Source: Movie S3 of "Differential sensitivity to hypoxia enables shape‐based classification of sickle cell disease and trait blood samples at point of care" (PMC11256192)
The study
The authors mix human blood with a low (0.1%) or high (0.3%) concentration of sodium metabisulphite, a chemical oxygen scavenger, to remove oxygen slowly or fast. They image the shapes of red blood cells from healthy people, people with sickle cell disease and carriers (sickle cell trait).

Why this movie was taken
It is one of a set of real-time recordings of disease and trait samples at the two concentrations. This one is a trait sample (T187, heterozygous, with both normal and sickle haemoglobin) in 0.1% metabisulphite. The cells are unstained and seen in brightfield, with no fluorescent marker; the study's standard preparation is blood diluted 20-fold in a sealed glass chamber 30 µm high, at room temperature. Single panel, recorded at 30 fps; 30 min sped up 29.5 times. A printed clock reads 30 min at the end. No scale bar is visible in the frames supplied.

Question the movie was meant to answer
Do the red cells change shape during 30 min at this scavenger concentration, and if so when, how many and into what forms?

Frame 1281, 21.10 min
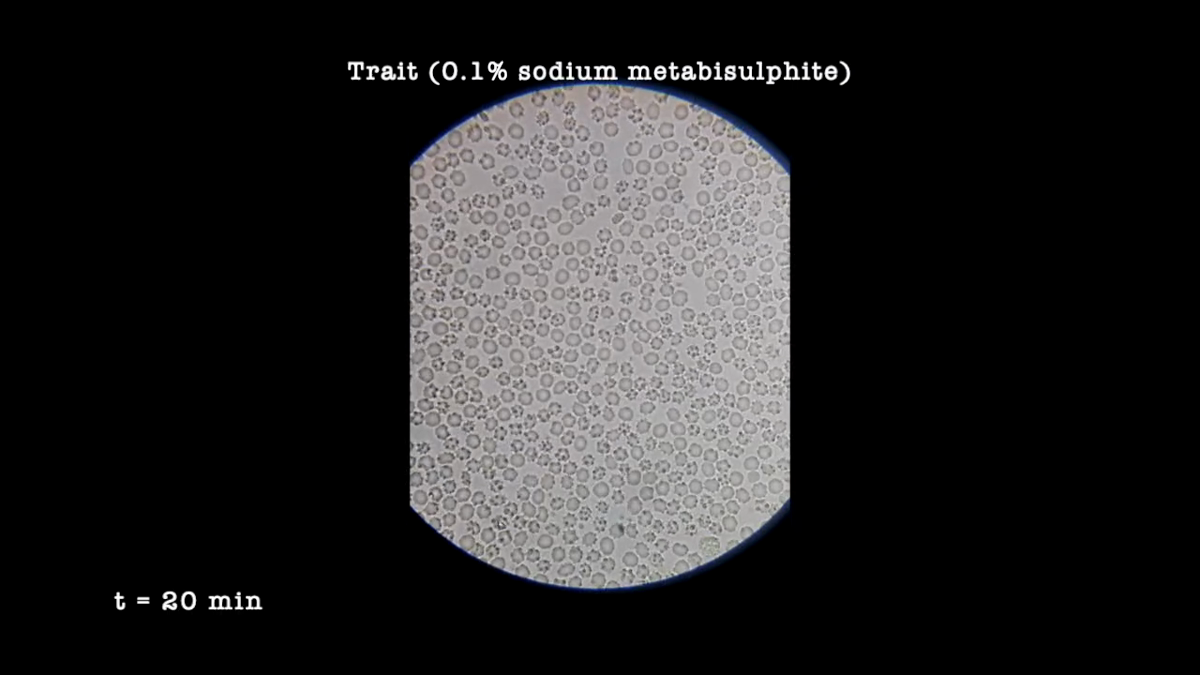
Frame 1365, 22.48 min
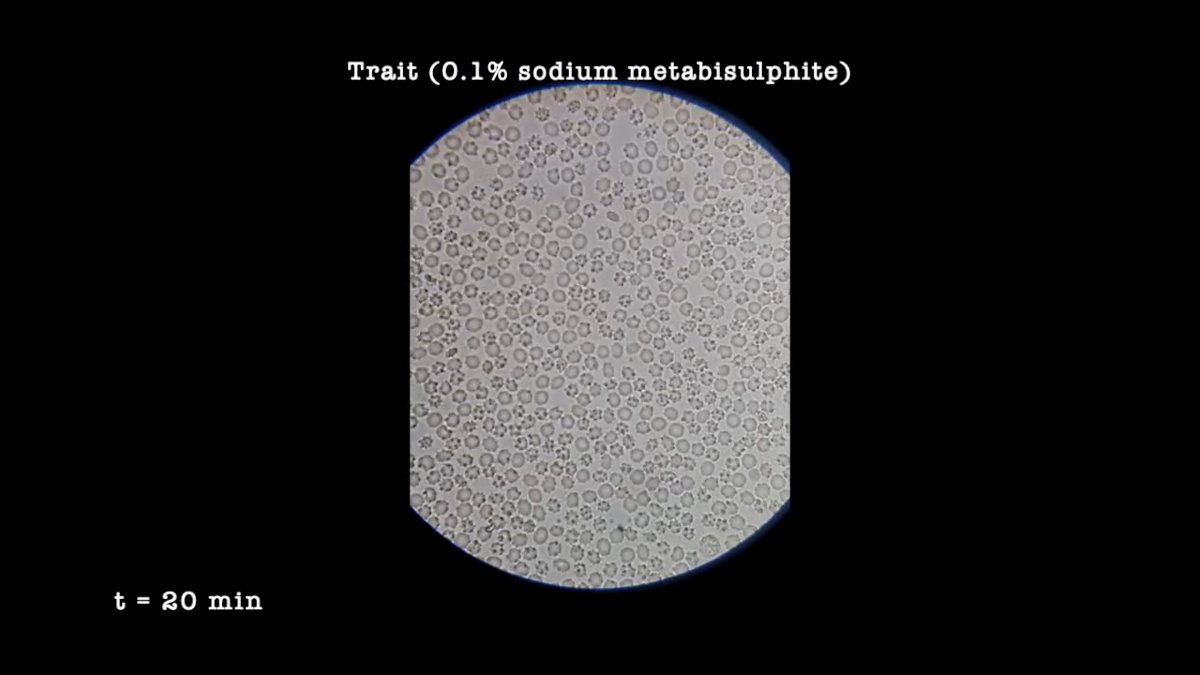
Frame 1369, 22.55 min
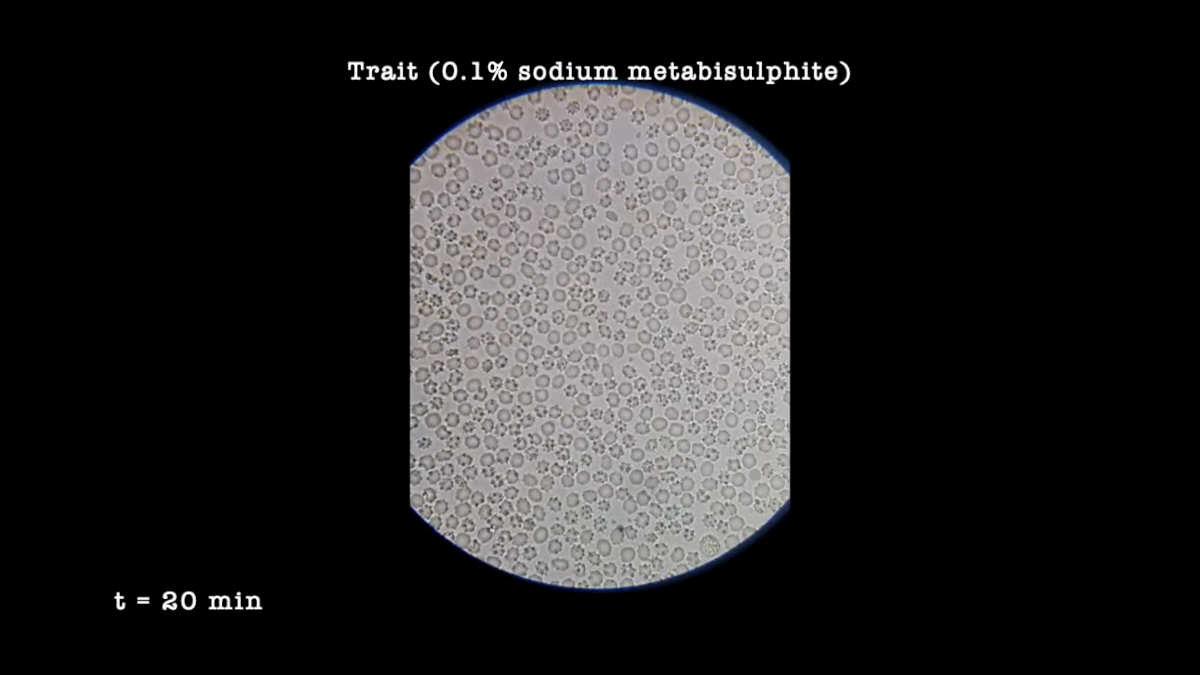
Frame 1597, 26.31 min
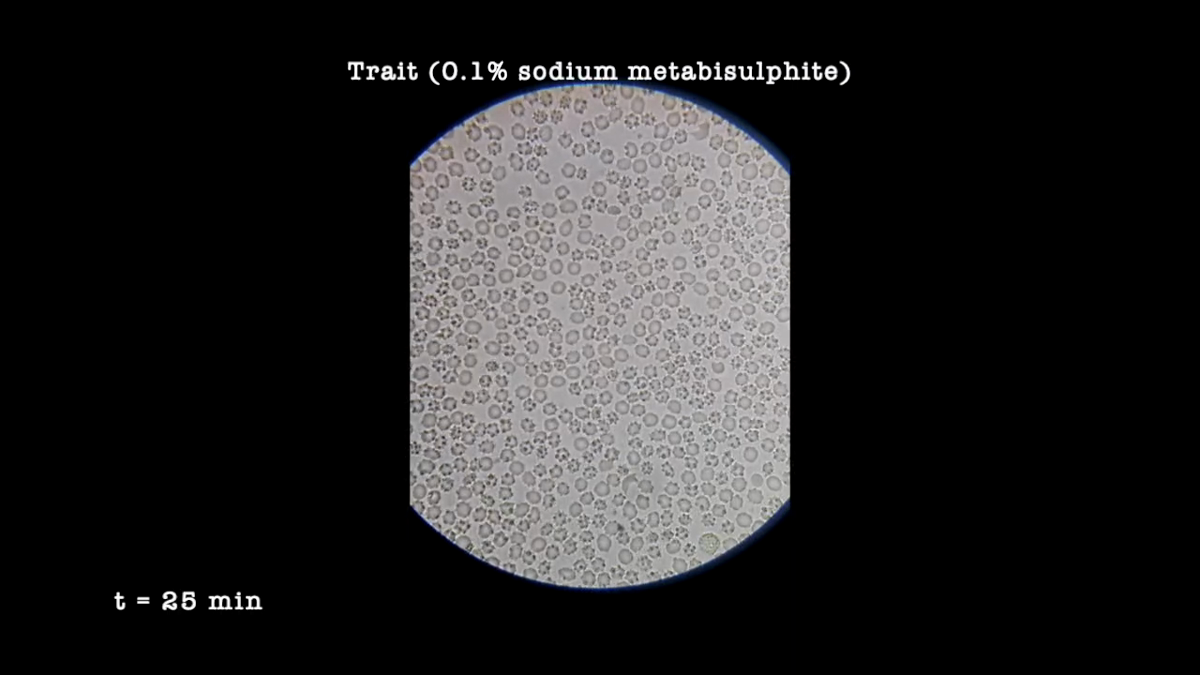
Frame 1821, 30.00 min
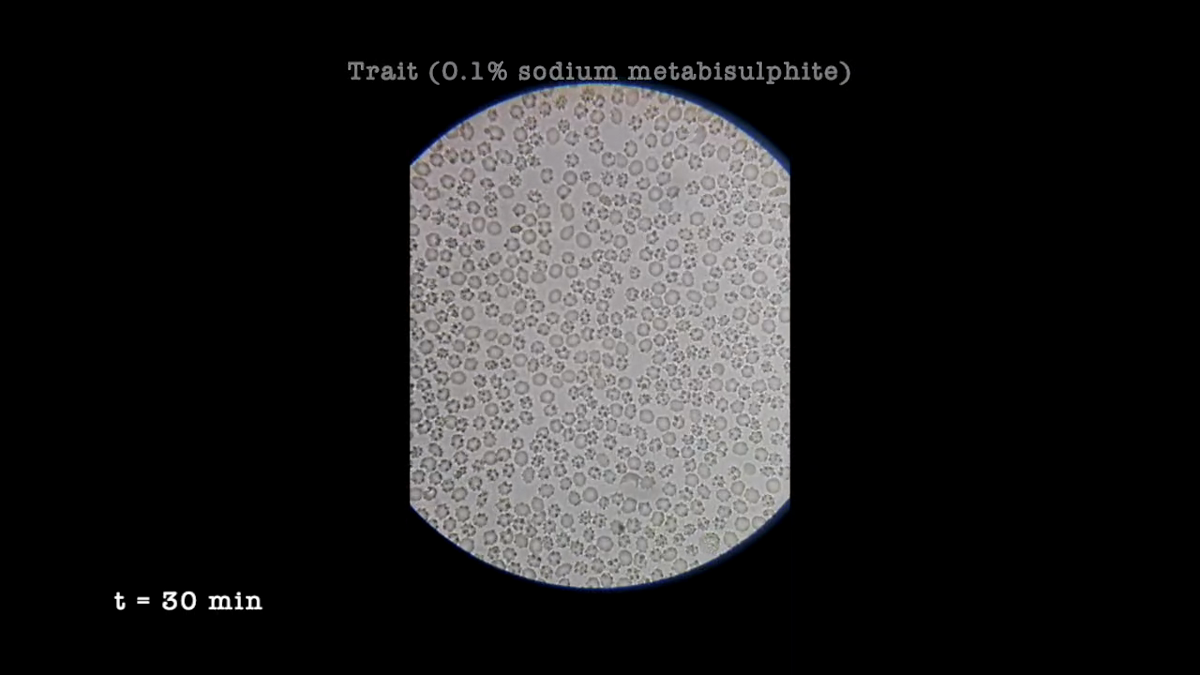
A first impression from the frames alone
Two distant trait cells sickle almost together after about 24 quiet minutes, then no wave follows. Following the whole recording, I saw no definite sickling until about 24 min. Two widely separated cells then changed within about 20 seconds each, at almost the same time, and kept their shapes to 30 min. If oxygen kept falling steadily, a growing trickle of further cells would be expected from the broad cell-to-cell spread in haemoglobin content. A near-coincident pair followed by about 6 min without another observed conversion is either chance or a hint of a brief chamber-wide trigger, such as an oxygen step or mechanical disturbance. Abrupt onset after a delay is established for sickle haemoglobin nucleation; the pairing is the unexplained part. With two events, chance is a serious possibility.

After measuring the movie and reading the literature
Two carrier cells sickle seconds apart, probably by chance
In one 30-minute recording of about 500 carrier red cells losing oxygen slowly, two widely separated cells collapsed into crescents about 8-12 seconds apart after 24 quiet minutes, and by eye no other cell in view clearly followed; the paper already plots such late first sickling, and the pairing is probably coincidence.

Limits first. This is two cells in one movie. No second low-dose carrier recording, no longer recording and no oxygen trace for this chamber exist, so a shared trigger cannot be tested directly. My blind event finder failed to recover the two known events, so 'no third event' rests on a census by eye.

Carrier red cells hold less than half sickle haemoglobin, so under slow oxygen loss most should stay round for a long time. Here they do. For 24 minutes the visible change is gradual spikiness (crenation). Then two of roughly 500 cells collapse into crescents. A spiky cell at upper right begins at 23.93-24.00 min and a smooth disc in the lower field at 24.13-24.20 min, so about 8-12 seconds apart and roughly 170 micrometres away. Both keep their shape to 30 min. In the last frame I see no other clear crescent formed in the field, but one elongated spiky cell at the right edge has an unknown onset.

Was there a shared trigger? Brightness, sharpness, drift and whole-field similarity show no step at that moment. That argues against a jolt or refocus. It does not exclude a small oxygen change.

The same donor's sample at the higher dose (by caption; its printed label says 0.1%) shows close onsets too. Of four early cells followed, one changes at about 6.0 min and three distant ones within roughly 8 seconds at 6.2-6.3 min. Tens follow by about 8 min. So seconds-apart onsets are not peculiar to this movie; the silence afterwards is. Clustering in both films could hint at a common cause, but a rising rate predicts it in the faster one.

The source paper explains most of this. It plots first-cell times near 25, 37 and 40 min for carriers at 0.1%, so a start near 24 min is ordinary and 30 min may be too early for a wave. Its oxygen fit gives about 8.5% at 24 min and 2.4% at 30 min. Rapid collapse after an absolute delay has been filmed before (PMC3832362), and theory makes sickling time very sensitive to each cell's haemoglobin (PMC7334536).

Against chance: two independent onsets within 10 seconds have a probability of only about 1-5%, and a rising hazard should have produced more cells by 30 min. But the pair was picked after looking. I put chance at about 80%. The timing and shapes are seen; polymerisation, independence and oxygen are untested. The observation stands, the suggested trigger is not supported, and little is new.

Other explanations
1. Brief chamber-wide trigger (oxygen step or jolt), about 10%. For: 2 distant cells within about 10 s, and 3 distant cells within about 8 s in S4. Against: no brightness, focus, drift or field-wide match change, and only 2 of about 500 cells responded. Oxygen not measured, so not excluded. 2. Cell-to-cell signal or travelling front, about 2%. Against: no conversions seen by eye between the two cells. 3. Artefact (splice, focus, cell rolling on edge), about 3%. Against: crescents persist about 6 min while neighbours stay in focus. 4. Collapse that is not sickling (membrane damage, adhesion to glass), about 5%. For: both crescents are pale with a faint fan; polymer is not visible. Against: similar smooth crescents are among the first sickled cells in S4.

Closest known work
Nearest: PMC11256192 (source, opened): same sample type and dose, plots when the first cell in the field sickles. Left as new: only the 8-12 s spacing of one pair and the absence by eye of a clear in-field follower, which I do not consider a finding. PMC3832362 (opened, passages): metabisulphite video of cultured SS cells; 4.3 min with no sickling, then each cell changes rapidly, typically within seconds; differs in genotype and event number, no pairing in passages read. PMC7334536 (opened, passages): theory that sickling time is extremely sensitive to intracellular haemoglobin concentration and the deoxygenation course, trait included; no pairs in passages read. PMC11008125 (opened, passages): single SS-cell sickling kinetics differing between cells; not trait.

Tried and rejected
Blind persistent-change finder, 15-29 min: failed its positive control (A about 64th of 358, B not found), so it counts neither for nor against further events. Single-pair patch match could not rank the events. Roundness segmentation in S3 has a noisy 0.17-0.26 baseline and misses touching cells, though it detects mass sickling in S4, S1 and S2. Candidate third events: one narrow cell and dark cells were pre-existing or gradual, the right-edge cell has unknown onset. Reading that close onsets are unique to S3: rejected, S4 shows them too.

